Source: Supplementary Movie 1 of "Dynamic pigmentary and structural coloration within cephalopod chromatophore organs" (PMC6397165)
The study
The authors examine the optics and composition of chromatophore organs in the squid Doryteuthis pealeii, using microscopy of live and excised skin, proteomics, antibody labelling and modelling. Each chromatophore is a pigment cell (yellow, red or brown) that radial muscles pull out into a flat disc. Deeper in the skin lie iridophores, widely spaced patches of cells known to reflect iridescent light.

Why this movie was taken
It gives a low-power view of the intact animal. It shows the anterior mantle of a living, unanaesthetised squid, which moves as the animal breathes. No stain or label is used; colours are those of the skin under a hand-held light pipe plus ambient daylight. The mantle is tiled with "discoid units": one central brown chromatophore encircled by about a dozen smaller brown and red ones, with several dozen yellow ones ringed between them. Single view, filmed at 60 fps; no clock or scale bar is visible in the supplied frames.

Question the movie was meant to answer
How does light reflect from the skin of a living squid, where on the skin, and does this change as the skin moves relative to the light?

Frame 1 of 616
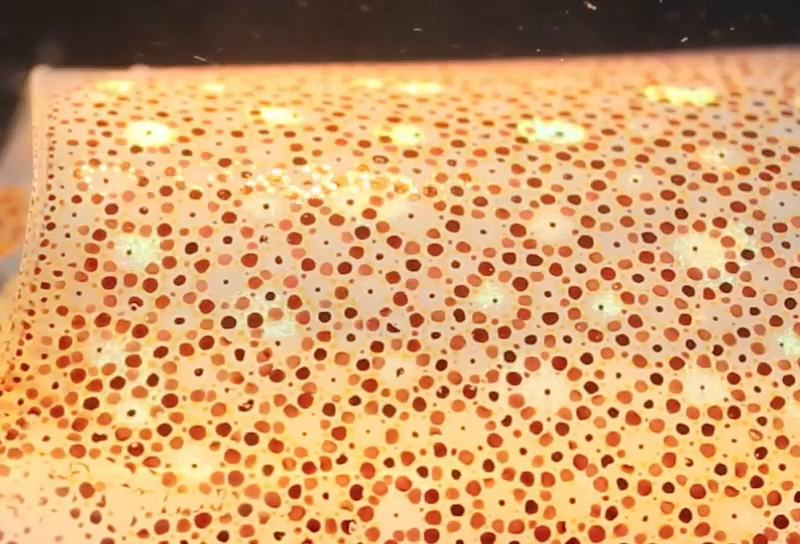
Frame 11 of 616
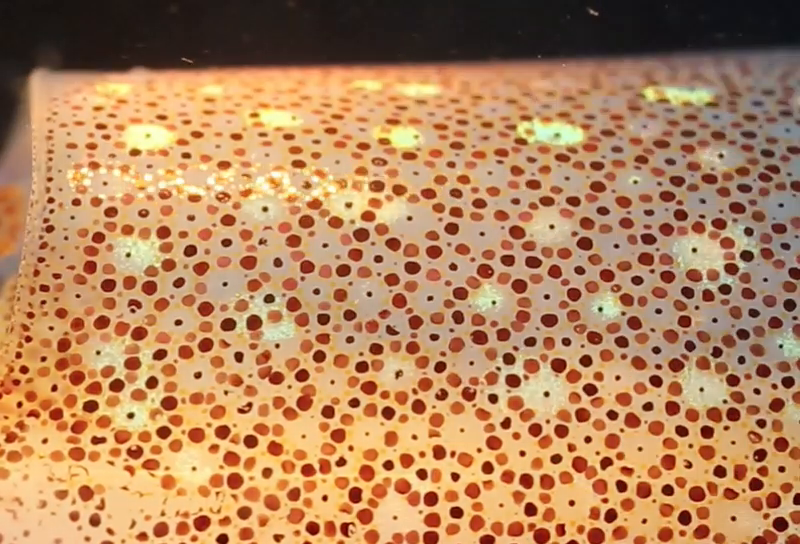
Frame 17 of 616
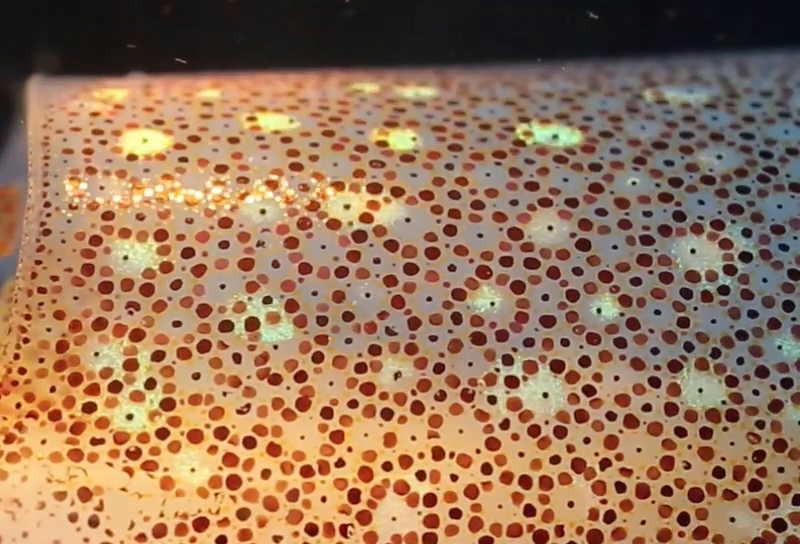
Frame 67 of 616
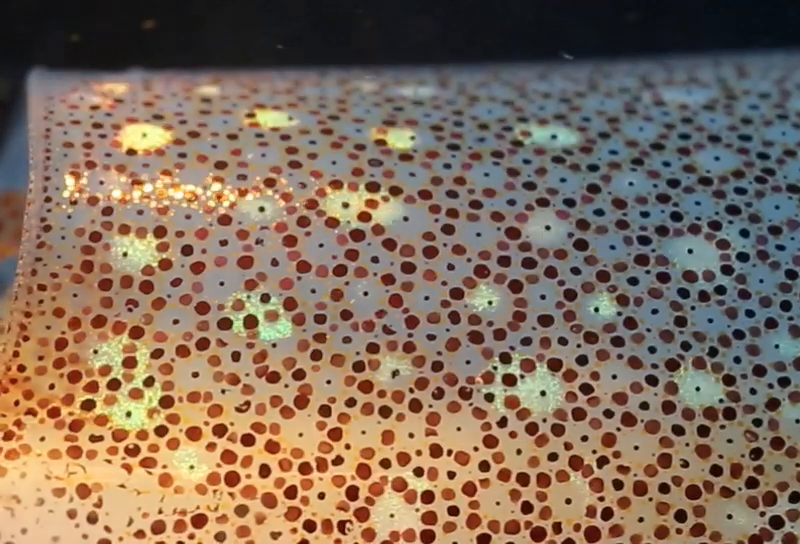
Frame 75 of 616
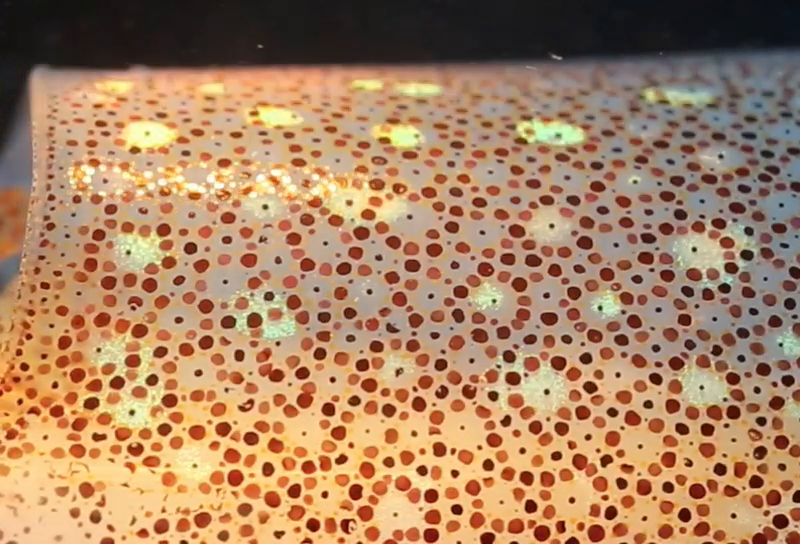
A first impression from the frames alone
Chromatophore sites glint strongly as the geometry changes, while their pigment discs keep their size. Seen: compact bright specks sit on or beside ring chromatophores. They appear over different cells at frames 17, 67, 195, 277, 343, 451 and 571, while the large discs stay the same size. They nearly vanish at frames 125-163 although the front skin is still warmly lit, so intensity alone does not set them. Known: chromatophores are classically treated as pigment filters and iridophores as the reflectors. Inference: a directional reflector lies in or over each chromatophore organ, giving it structural as well as pigmentary colour. Moulded skin surface is not excluded by this movie.

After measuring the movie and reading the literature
Squid colour cells glint like small mirrors
In a living squid, tiny spots in the pigment-cell layer flash brightly and switch off as the light moves while the larger pigment cells barely change size, which is the discovery the source paper itself announces.

The main movie does not by itself show that the mirrors belong to the large ring discs. Most bright specks lie between them: only 6-16 of 94 large discs in the strip rows sparkle internally at frames 17, 67, 277 and 451, and none at 343. A bias to yellowish sites, where small yellow chromatophores sit, appears in 5 of 9 strip frames and fails in 4. No index-matching, single-cell goniometry or reflectin-removal test can be run on these data.

What is seen is solid. The strip of specks moves along the mantle, front-heavy at frames 17 and 67 and rear-heavy at 277 and 343. With the skin registered and static texture removed, specks return to the same points in 6 of 6 frame pairs, from 19/122 to 50/83, against 2-6% in shifted controls. They therefore belong to skin structures. Brightness does not explain them: frames 25-75 hold 65-131 front peaks, frames 137-177 hold 39-63 although the skin there is slightly brighter. The drop is partial by this count, and frame 125 is too clipped to use. Tracked large discs (132 of 134) stay near their median area, with drifts that follow exposure. Small yellow cells could not be sized.

The other movies supply the missing tests. In Movie 3, with cell classes taken from a low-glint frame, 84-90% of glint pixels fall on yellow areas covering 39% of the field, and 0.1-1.4% in blank-skin cores covering 14%, in 5 of 5 frames. In Movie 2 the outer hyaline layer is gone, and yellow, red and brown discs still light and go dark; this is by eye. In Movie 5, under a fixed lamp, resting skin gives no glint pixels and opened cells do. Movie 4 shows one multi-hued cell that does not switch in the frames viewed. Surface glare and iridophores are thus unlikely as the main source, most firmly for yellow cells.

The mechanism is inferred. Reflectin label in sheath cells and a layer model support it, but another interface in the organ remains possible.

The paper reports all of this. Fig. 1a is this view with arrows on the strip, Fig. 2 isolates light angle and expansion, Fig. 3 follows hue in one cell, and the movie description says different sets sparkle as the angle changes. Searches brought up no separate report. It is a correct rediscovery; only the counts are added.

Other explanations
1. Wet or moulded outer-surface glare. For: the strip lies where a curved mantle could mirror the lamp, and the main movie alone does not exclude it. Against: Movie 2 glints without the hyaline layer; Movie 3 blank-skin cores hold 0.1-1.4% of glint pixels against 14% of area. Bulges raised over opened cells are not fully excluded. About 0.04.
2. Iridophores seen between chromatophores. For: most specks lie between large discs; yellow assignment is weak in 4 of 9 frames. Against: iridophore patches are larger, greenish and lit outside the strip in the same frames; Movie 5's field has none by the authors' statement and still glints on opening. About 0.03.
3. Exposure and clipping. For: f97-125 and f225-241 are clipped and hide specks. Against: more specks at lower skin brightness, non-overlapping ranges. Explains part of the dropout.
4. Expansion switching the glints in the main movie. Large discs show no matching change; small yellow cells were unmeasured, so not excluded for them. Expansion does gate glints in Movie 5.
5. Within the main explanation: an interface at the saccule or granule mass rather than reflectin layers. Raised by the authors, not excluded.

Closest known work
PMC6397165 (source paper, opened): the only paper I opened, and the nearest. Same movie, phenomenon and interpretation. Left as new: only my site-recurrence, matched-brightness and glint-location counts. Not opened (abstracts in search results only): PMC9259870 and PMC9779258, reflectin in iridocytes; PMC8285536, angle-dependent reflectin films; PMC8250766, chromatophore tracking in the same species; PMC4021644, pigment plus structural colour in geckos.

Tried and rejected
First yellow map (one frame) too sparse, and a speck threshold that could not detect sparkle on dark discs, so its 0% is not evidence. First disc tracking gave no output, rerun. First speck count included iridophores, replaced. Recurrence without removing static texture was superseded: 26 of 43 peaks at 145 also occur at 163, so the earlier 35-40% for 67->451 and 17->451 falls to 25-31%. Colour classes taken from the glinting frame itself are partly circular (Movie 5 100% on yellow; Movie 3), so Movie 3 was redone from a low-glint frame; Movie 5's co-location is by eye. The blank-skin class found no area in Movie 2. Sampling Movie 5 every 60 frames missed the stimulations.

